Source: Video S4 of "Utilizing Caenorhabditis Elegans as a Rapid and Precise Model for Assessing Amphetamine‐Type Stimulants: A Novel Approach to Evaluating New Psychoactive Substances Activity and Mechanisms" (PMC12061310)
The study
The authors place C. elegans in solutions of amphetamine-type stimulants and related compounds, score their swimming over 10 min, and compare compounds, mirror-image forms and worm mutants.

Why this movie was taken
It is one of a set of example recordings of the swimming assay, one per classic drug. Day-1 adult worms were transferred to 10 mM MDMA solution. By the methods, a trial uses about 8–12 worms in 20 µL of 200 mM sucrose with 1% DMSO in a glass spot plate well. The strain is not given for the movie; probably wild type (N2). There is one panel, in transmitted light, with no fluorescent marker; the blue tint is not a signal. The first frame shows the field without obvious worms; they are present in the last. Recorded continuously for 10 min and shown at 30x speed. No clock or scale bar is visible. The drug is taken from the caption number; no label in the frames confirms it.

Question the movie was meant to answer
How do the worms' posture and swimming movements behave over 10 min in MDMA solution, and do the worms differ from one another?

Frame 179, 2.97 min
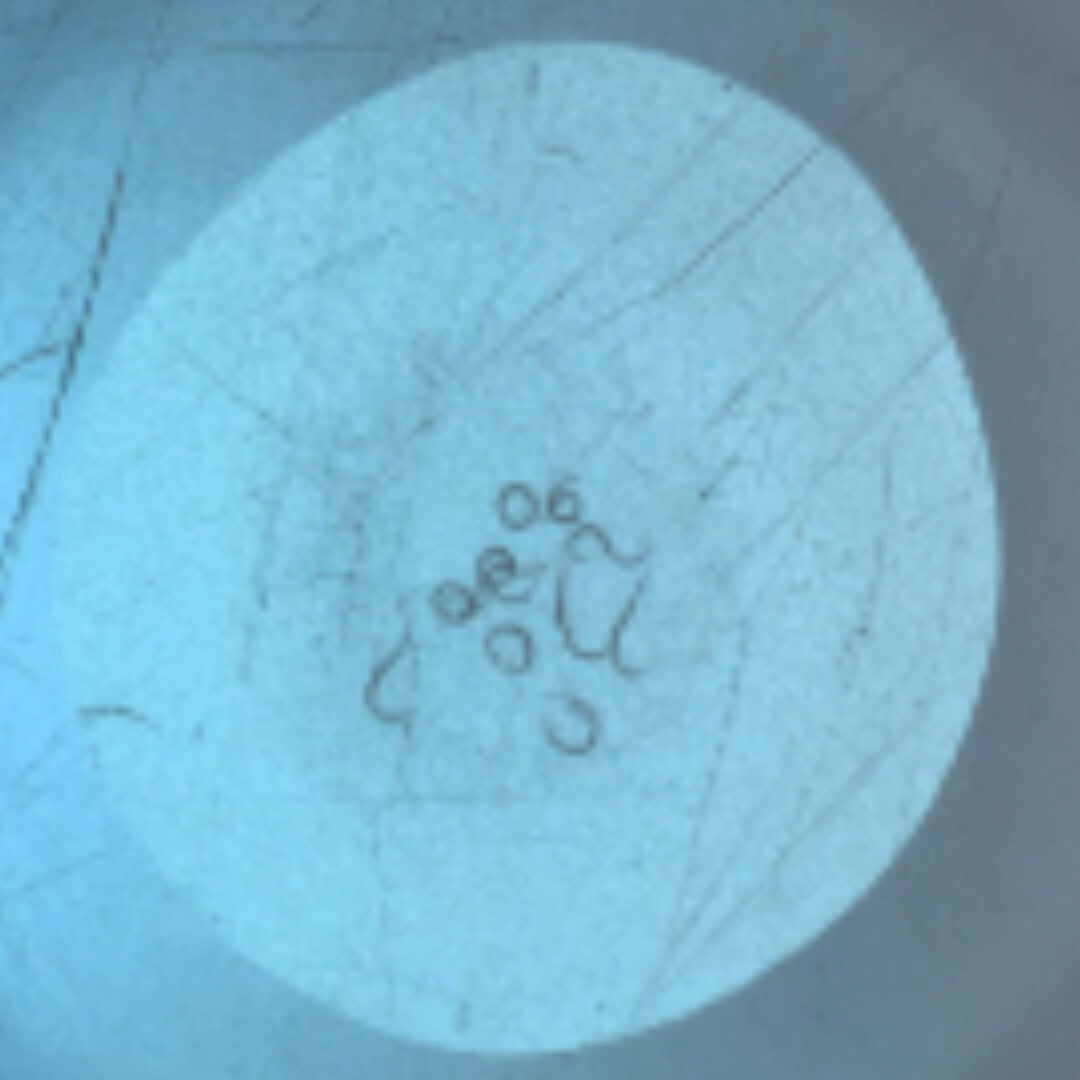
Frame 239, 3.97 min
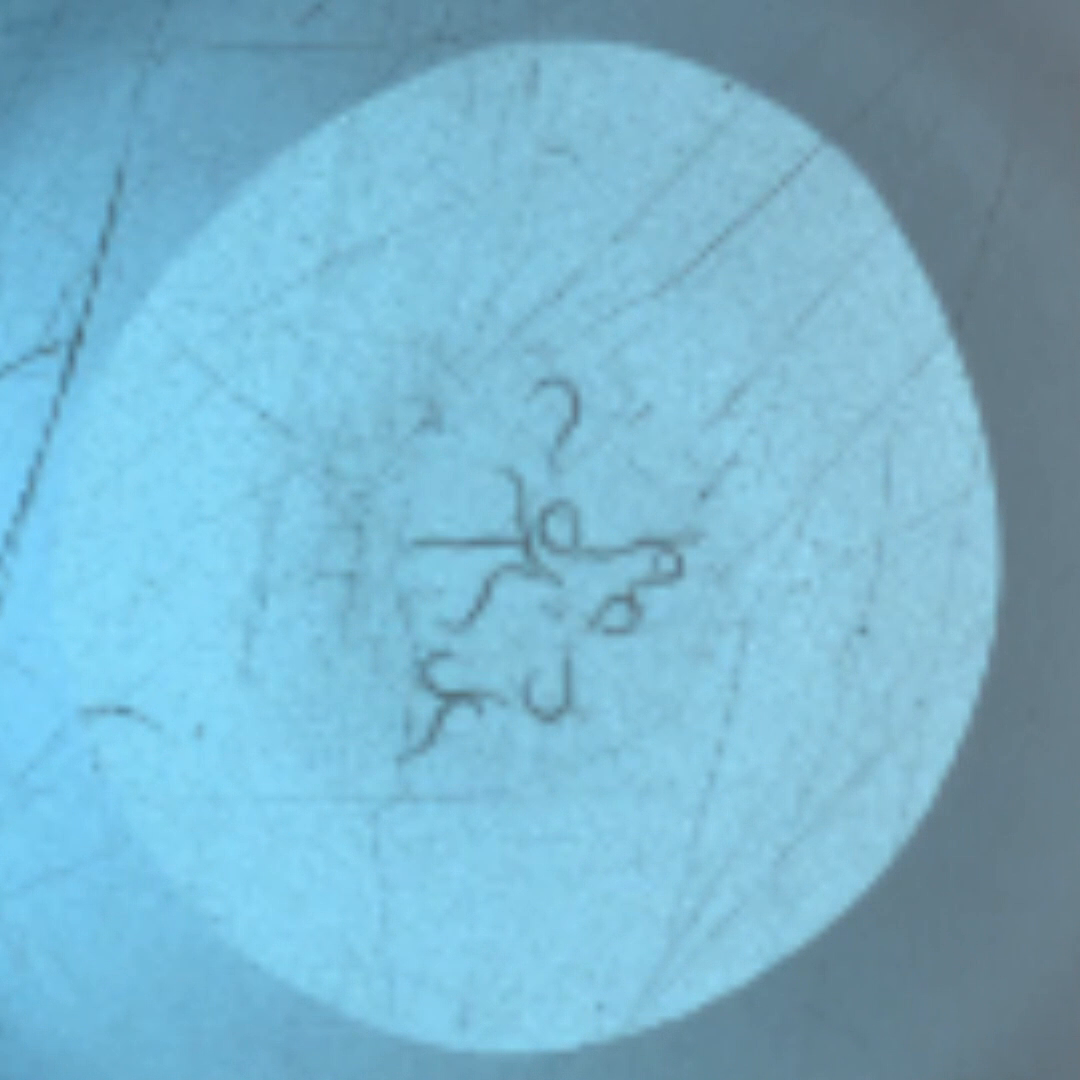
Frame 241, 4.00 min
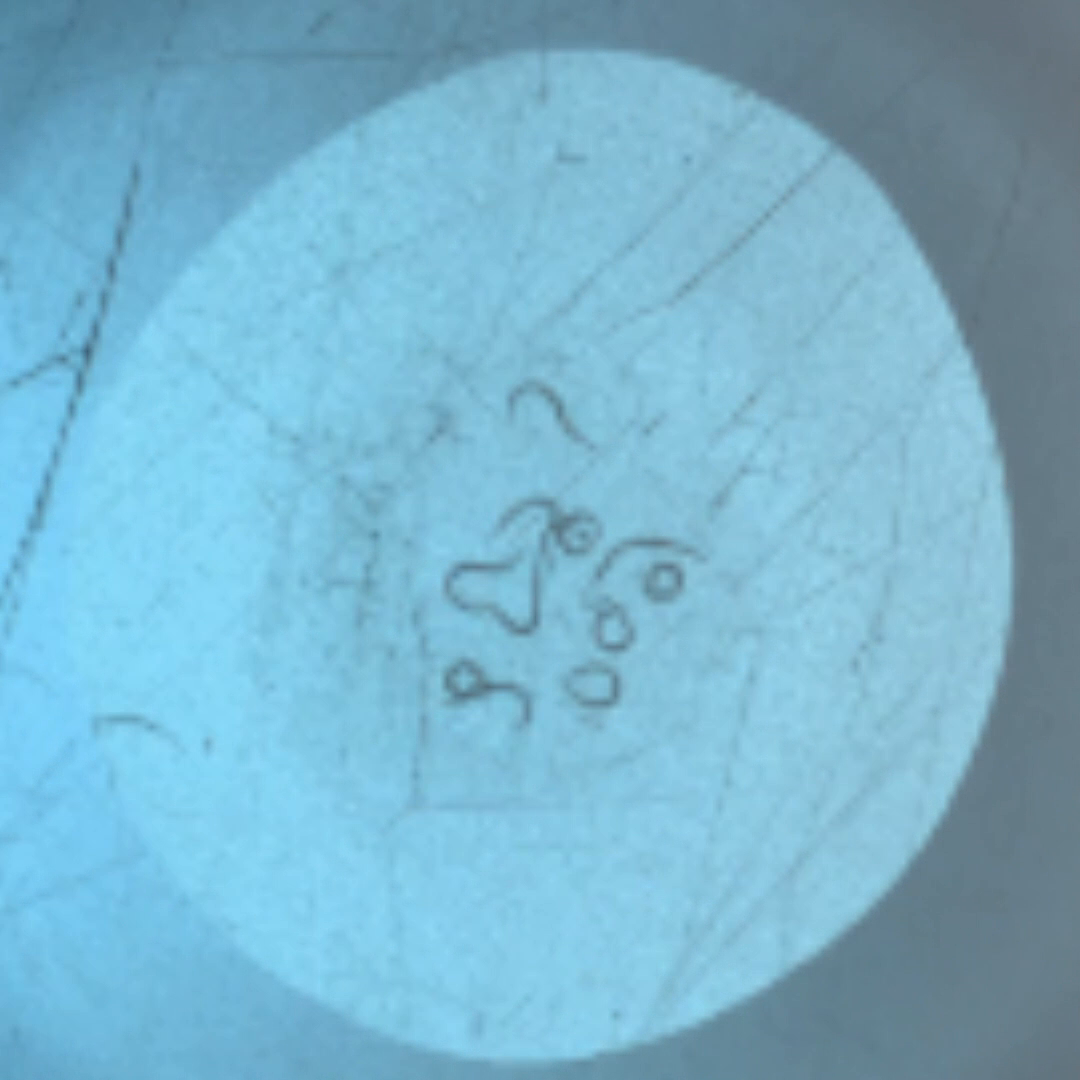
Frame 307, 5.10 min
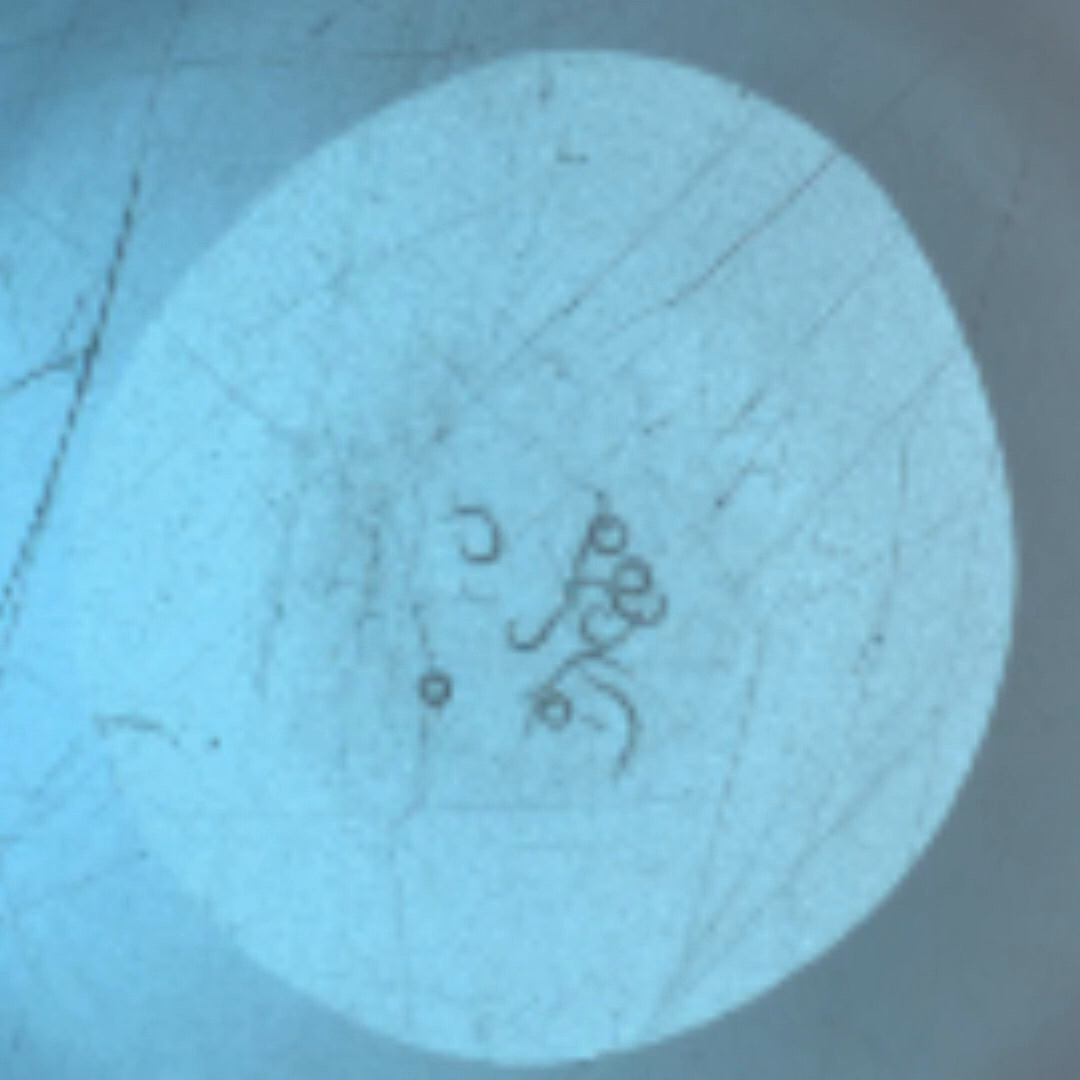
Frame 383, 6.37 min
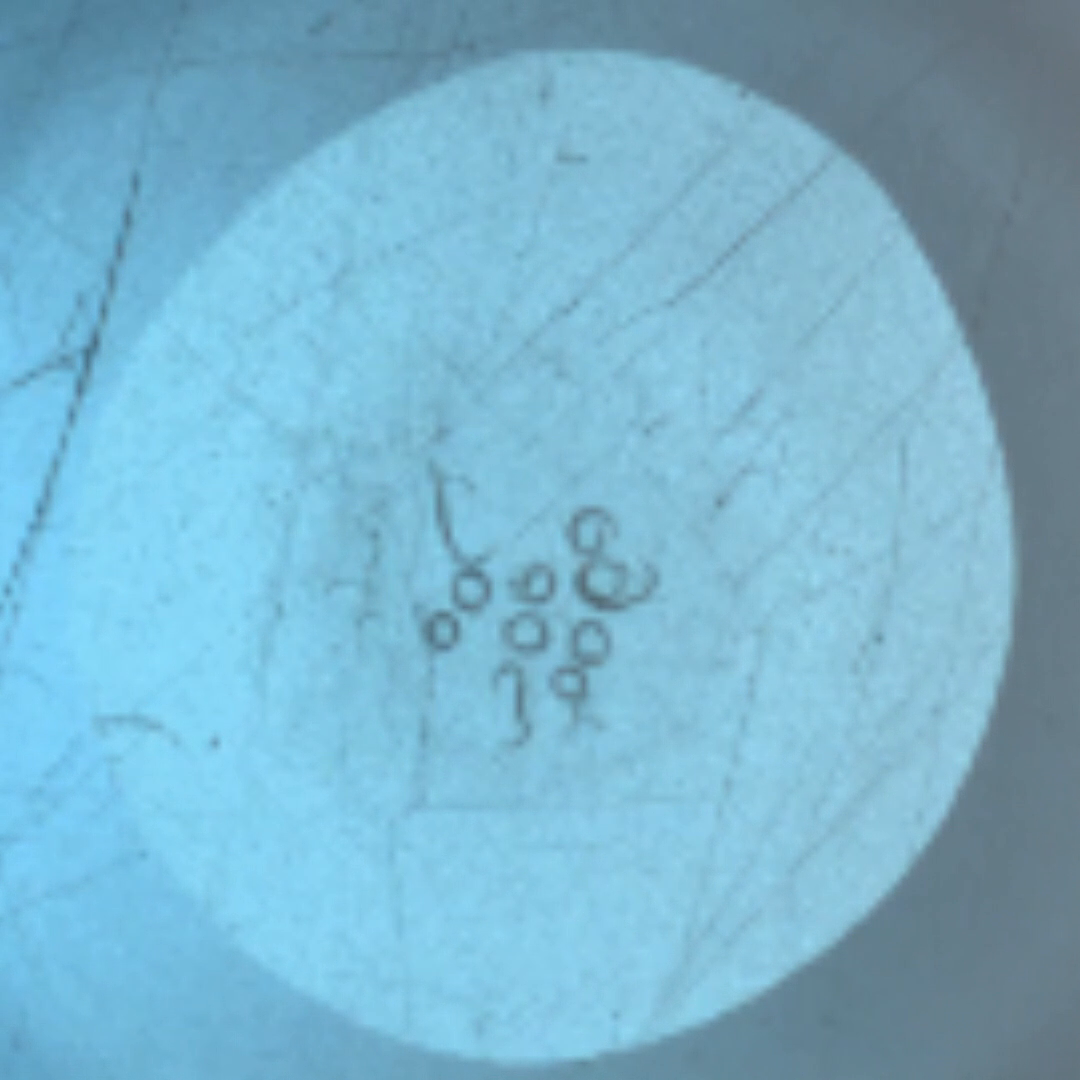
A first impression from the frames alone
One end of the body coils tightly while the rest stays extended, repeatedly through the movie. Seen: outlines made of a small closed loop continuous with a straight, hooked or wavy tail recur over minutes in different places, and a few stand fairly free of other worms (2.00, 4.00, 7.70 min). At 8.28 min a dumbbell outline could be one worm looped at both ends or two worms touching. Known: the bend is normally passed along the body by proprioceptive coupling between motor neurons. Inference: the drug state may uncouple body regions, so one end locks into a one-sided contraction that does not propagate. This is a different defect from whole-body coiling. If the looped end is always the head, the head motor circuit is implicated; the frames do not tell head from tail.

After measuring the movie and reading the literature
Drugged swimming worms sometimes curl only one end
In a movie of worms in MDMA solution, 20 outlines over ten minutes show a single worm with one end looped and at least 30% of the body stretched out, but several of the cited "ring with a tail" outlines are two worms touching, and whether the drug causes the posture was not testable.

Three needed tests could not be run. There is no drug-free movie, so the drug as cause is untested. Decoded frames are 2 s apart, so whether a bend travels is untested. Worms were not tracked through contacts, so the order in which a coil winds is untested.

What can be asked is whether a ring with a tail is one animal. A closed ring here is about one worm long, so a ring touching a neighbour looks the same. Length separates them: of 154 ring-plus-tail outlines, 115 lie at 80-140 px, one worm, and 32 at 180-280 px, about two. Several cited examples are in the second group: 223 px at 2.00 min, 229 px or more at 4.57 min; 4.00 min is intermediate at 186 px. The 7.70 min outline is one worm, but is open or hooked 2 s before and after.

The posture is real but a minority: 20 of the 154 outlines are one worm long with a tail of at least 30%. Most one-worm outlines, 94 of 114, are nearly closed rings with short tails. Of 18 chains, 16 last one decoded frame. One worm seems to hold a hooked or looped end with the other end extended for about 22 s at 8.43-8.80 min, but only three of those frames, about 4 s, measure as a separate outline of one-worm length.

The S3 movie repeats it: 24 of 197 single-length outlines, 20 of the 24 in the first two fifths. By eye several worms have one end looped and the rest extended at frames 37-93, and rings stand at some of those places later. Scratches near some tails and an uncalibrated worm length weaken that movie. S1 has some 6-shapes, S2 no clear case, and the text and supplement disagree on which of S2 and S3 is METH.

The simplest reading is that a partial loop is one form of the same coiling as a closed ring. Against this, partial loops in MDMA do not decline with time (5, 4, 5, 2, 4 per fifth). Regional uncoupling is possible but unsupported by any measurement here, and taper did not tell head from tail, so no head circuit is implicated.

Figure 1 of the source plots only percent paralysed, and the text searched describes a locked neck on agar. The nearest known work, CeleST, counts "O" and "6" curls of swimming worms. What is left as new is the setting in these drugs. Isolated worms with a head marker, filmed fast with and without drug, would decide it.

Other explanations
(1) One body region is locked while the rest is uncoupled, about 14%. For: the 507-529 worm, about 22 s by eye, and S3 worms by eye; the paper reports a "neck-locked" posture on agar. Against: 16 of 18 MDMA chains last one decoded frame. Missing test: curvature maps at swimming frame rate, head marker, calcium; cannot be run here.
(2) All are two worms touching, about 5%. For: 32 of 154 outlines have two-worm length. Against: 20 single-length outlines with long tails and free-standing S3 worms.
(3) Ordinary deep turns or the 6-shaped curl of normal swimmers, not drug related, about 13%. For: most chains are brief, and no drug-free movie exists; CeleST describes the shape in swimmers without these drugs. Against: by eye, open shapes at frames 21-25 in S3 are followed by several looped worms from frame 37, but this is time after transfer, not a drug control.

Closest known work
PMC4102393 (CeleST; opened at the curling passages), nearest: swimming C. elegans can stop and curl into an "O" or "6"; these and shapes in between are counted as Curling, which increases with age. Same: the posture and the continuum. Left as new: only its occurrence in these amphetamine-type drug movies and one hold of about 22 s read by eye.
PMC12061310 (source; opened): neck-locked crawling in METH and MDMA on agar. Same: a regional posture effect. Differs: agar, no loop in liquid found.
PMC5030097 (abstract only): coils as body wave plus head-curvature pulse; omega and delta turns. Differs: no drug.
PMC6010301 (abstract only): trp-1/trp-2 in head steering; a lead.
PMC3411251 (abstract only): SWIP and dopamine; posture not checked.

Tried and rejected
Head or tail by taper: run, no answer. Automatic tracking of partial loops: MDMA chains of 1-2 decoded frames, S3 at most 3; open hooks and contacts break chains, so this neither confirms nor excludes long holds. My first wording that S3 is "stronger" is not supported by counts: 24 of 197 single-length outlines (12%) in S3 against 20 of 114 (18%) in MDMA. S3 lengths are not independently calibrated: its open outlines have median 64 px, n=2125, probably scratches and fragments. Scratches in S3 frame 1 lie near some apparent tails, so the long holds there by eye are partly open to this artefact. Frozen or repeated frames: rejected in S4 and S3. First scripts failed on memory or gave no output. Five literature searches found no paper on one-ended coils with these drugs (open abstracts only).

